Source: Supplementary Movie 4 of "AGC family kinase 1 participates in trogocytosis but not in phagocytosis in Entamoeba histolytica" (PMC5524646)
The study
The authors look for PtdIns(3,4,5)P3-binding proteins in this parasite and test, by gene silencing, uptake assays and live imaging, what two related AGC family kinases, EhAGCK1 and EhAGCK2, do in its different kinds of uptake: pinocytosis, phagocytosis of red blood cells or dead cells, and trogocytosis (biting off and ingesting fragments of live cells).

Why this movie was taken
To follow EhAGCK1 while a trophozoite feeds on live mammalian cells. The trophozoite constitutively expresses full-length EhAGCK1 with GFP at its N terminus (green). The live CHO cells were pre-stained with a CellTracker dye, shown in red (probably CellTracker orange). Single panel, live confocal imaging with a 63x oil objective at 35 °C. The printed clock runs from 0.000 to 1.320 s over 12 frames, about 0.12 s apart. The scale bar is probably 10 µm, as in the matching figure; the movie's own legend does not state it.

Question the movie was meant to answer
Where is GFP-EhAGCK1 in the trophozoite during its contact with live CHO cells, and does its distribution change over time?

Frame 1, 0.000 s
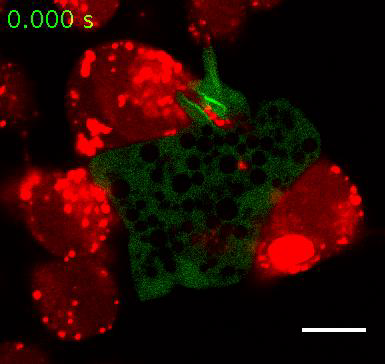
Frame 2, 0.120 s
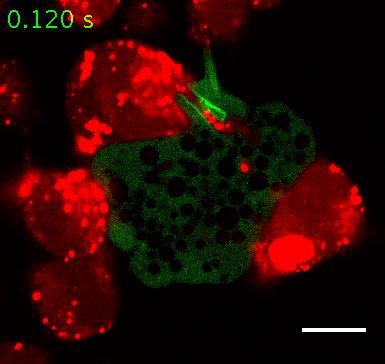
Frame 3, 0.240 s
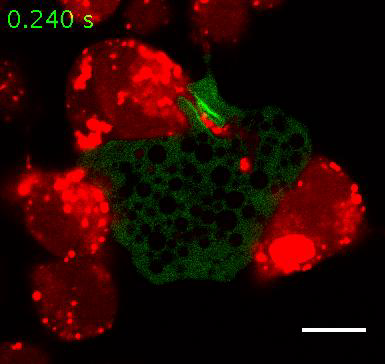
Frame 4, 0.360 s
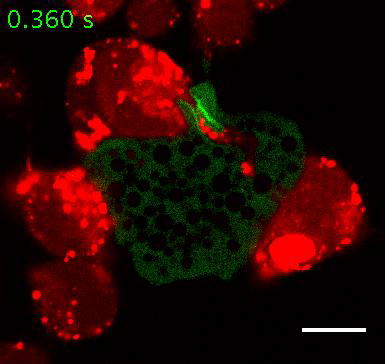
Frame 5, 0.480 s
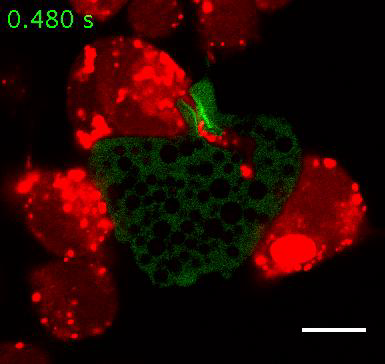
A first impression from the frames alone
The kinase coat stops at the inner waist of one apparently continuous piece of prey. Seen: GFP-EhAGCK1 lines both walls of the neck in every frame, while the beaded track, the dim pocket around it and the deeper spot never show a comparable line. The edge is clearest in frames 9 to 12, when coated strand, waist and uncoated beads lie in sequence. Established: work in this parasite separates a trogocytic tunnel from the trogosome it fills. Inference: a membrane-identity boundary (lipid, actin or both) may persist inside one compartment before it is cut off. The kinase would then mark a zone held open or squeezed, not prey-bearing membrane in general. Tilt of the inner membrane could hide a weak coat.

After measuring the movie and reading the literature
Kinase coats the bite tunnel, not its sac
While this amoeba nibbles a live cell, one of its kinases lines the narrow tunnel through which the prey is drawn but not the sac that receives the bite, and the original paper already states, plots and draws this.

An amoeba feeding on a live cell draws a strand of prey through a narrow tunnel into a sac, the trogosome. The first reader noticed that GFP-EhAGCK1 lines the tunnel but not the deeper part of what looks like the same piece of prey, and proposed a membrane-identity boundary inside one compartment. The tests that proposal needs, z-stacks with membrane, lipid and actin markers, do not exist here. The boundary's cause is untested.

What is seen, in one event in one cell: in 12 of 12 frames both neck walls stand 4 to 9 times above cytosol, and beyond the beads the flanks show no line. Flank maxima stay below the cytosolic 95th percentile in 11 of 12 frames and exceed it by one grey level in frame 1. The pocket's far rim was judged by eye, and the traced path hardly samples the pocket in frames 10-12. Red crosstalk is unlikely.

One part of the observation is wrong. The coat does not stop at the waist throughout: on the bright wall it overlaps 69-84% of the bead train in frames 1-8, then falls to 5 pixels beyond the first bead by frame 12. This shift is not secure. The other wall retracts with an 8 px window but not with a 5 px one, and the narrow window fails on the bright wall in early frames. The neck turns in a single plane, and the authors say tunnels keep shifting planes.

Prey signal bridges beads and deep spot in frames 3-11 but not measurably in frames 1-2. The pocket may be sealed.

No other movie shows EhAGCK1 with live prey. Movie 5, with the sister kinase, shows by eye a coat ending along a red column. EhAGCK1 makes no coat in phagocytosis in 2 of 2 movies, while EhAGCK2 rims are visible in 2 of 2.

The paper reports the finding. Its text puts EhAGCK1 on tunnels and not on new trogosomes; Fig. 7c plots a line through the GFP-poor region in the last frame with no clear rim; Fig. 9d draws a coated tunnel opening into a connected, uncoated bulb. Three of three supplementary EhAGCK1 montages show the tunnel coat, though in 12b green also overlaps inner prey early on. A 2019 review states that AGCK1 is confined to the intermediate tunnel and that unclosed trogosomes carry PtdIns3P. EhLTP3 and EhPTEN1 show related tunnel patterns. Supplementary Figs 13 and 15, on EhAGCK2, were known only from legends.

The finding is real in substance and already reported. What is left is one uncertain edge shift in one event, so interest is low.

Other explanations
(1) The pocket is already a sealed trogosome pressed against the tunnel end, so the edge lies between two compartments. FOR: the authors analyse this place as a newly formed trogosome at 1.320 s (Fig. 7c). AGAINST: bead train looks continuous with the strand in 12/12 frames and red bridges beads and spot in frames 3-11. About 40% for pocket and deep spot; it agrees with the localisation above but removes the one-compartment claim. (2) Tilt or defocus hides a weak inner coat or makes the edge seem to move. FOR: one plane, turning neck, authors' remark that tunnels keep shifting planes. AGAINST: no deeper line in 12/12 frames. About 20% as the cause of the bare pocket; about 60% as contributor to the apparent edge shift. (3) Red suppressing green: under 5%. (4) GFP-rich neck cytosol or folded membrane: may thicken the bright wall; under 10% as the whole cause, since two thin lines stand above adjacent cytosol (and Fig. 7b). Overlapping possibilities, so these do not sum to 100%.

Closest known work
Nearest: PMC5524646 (source, opened): same cell and same finding, including a connected uncoated bulb in Fig. 9d; differs only in lacking a lengthwise profile over time. PMC6563779 (opened at passages): review saying AGCK1 is confined to the intermediate tunnel, AGCK2 is proximal, and unclosed and nascent trogosomes carry PtdIns3P; the same membrane-identity idea, without both markers measured together in the passages read. PMC8109825 (opened at passages): GFP-EhLTP3 lines the tunnel joining mouth and forming trogosome; different protein, authors liken the pattern to AGCK1. PMC9122207 (opened at passages): EhPTEN1 around the tunnel, lost after closure; different protein. PMC11642994 (opened, keyword search only): no match for tunnel or trogosome. Left as new: only the possible shift of the coat's inner edge, 1 event, not secure.

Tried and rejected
Red suppressing green as the cause of the bare zone: rejected. A stop fixed at the waist in all frames: rejected. Edge shift on both walls: not upheld, as the other wall shows none with the 5 px window. Path tracing lost the pocket in frames 10-12, so no strong claim is made there from the numbers. Movie 5 edge was not measured, only viewed. True elapsed time not established: printed 0.12 s steps sit oddly beside 2-3 s steps in the supplementary montages, so no speeds are given.

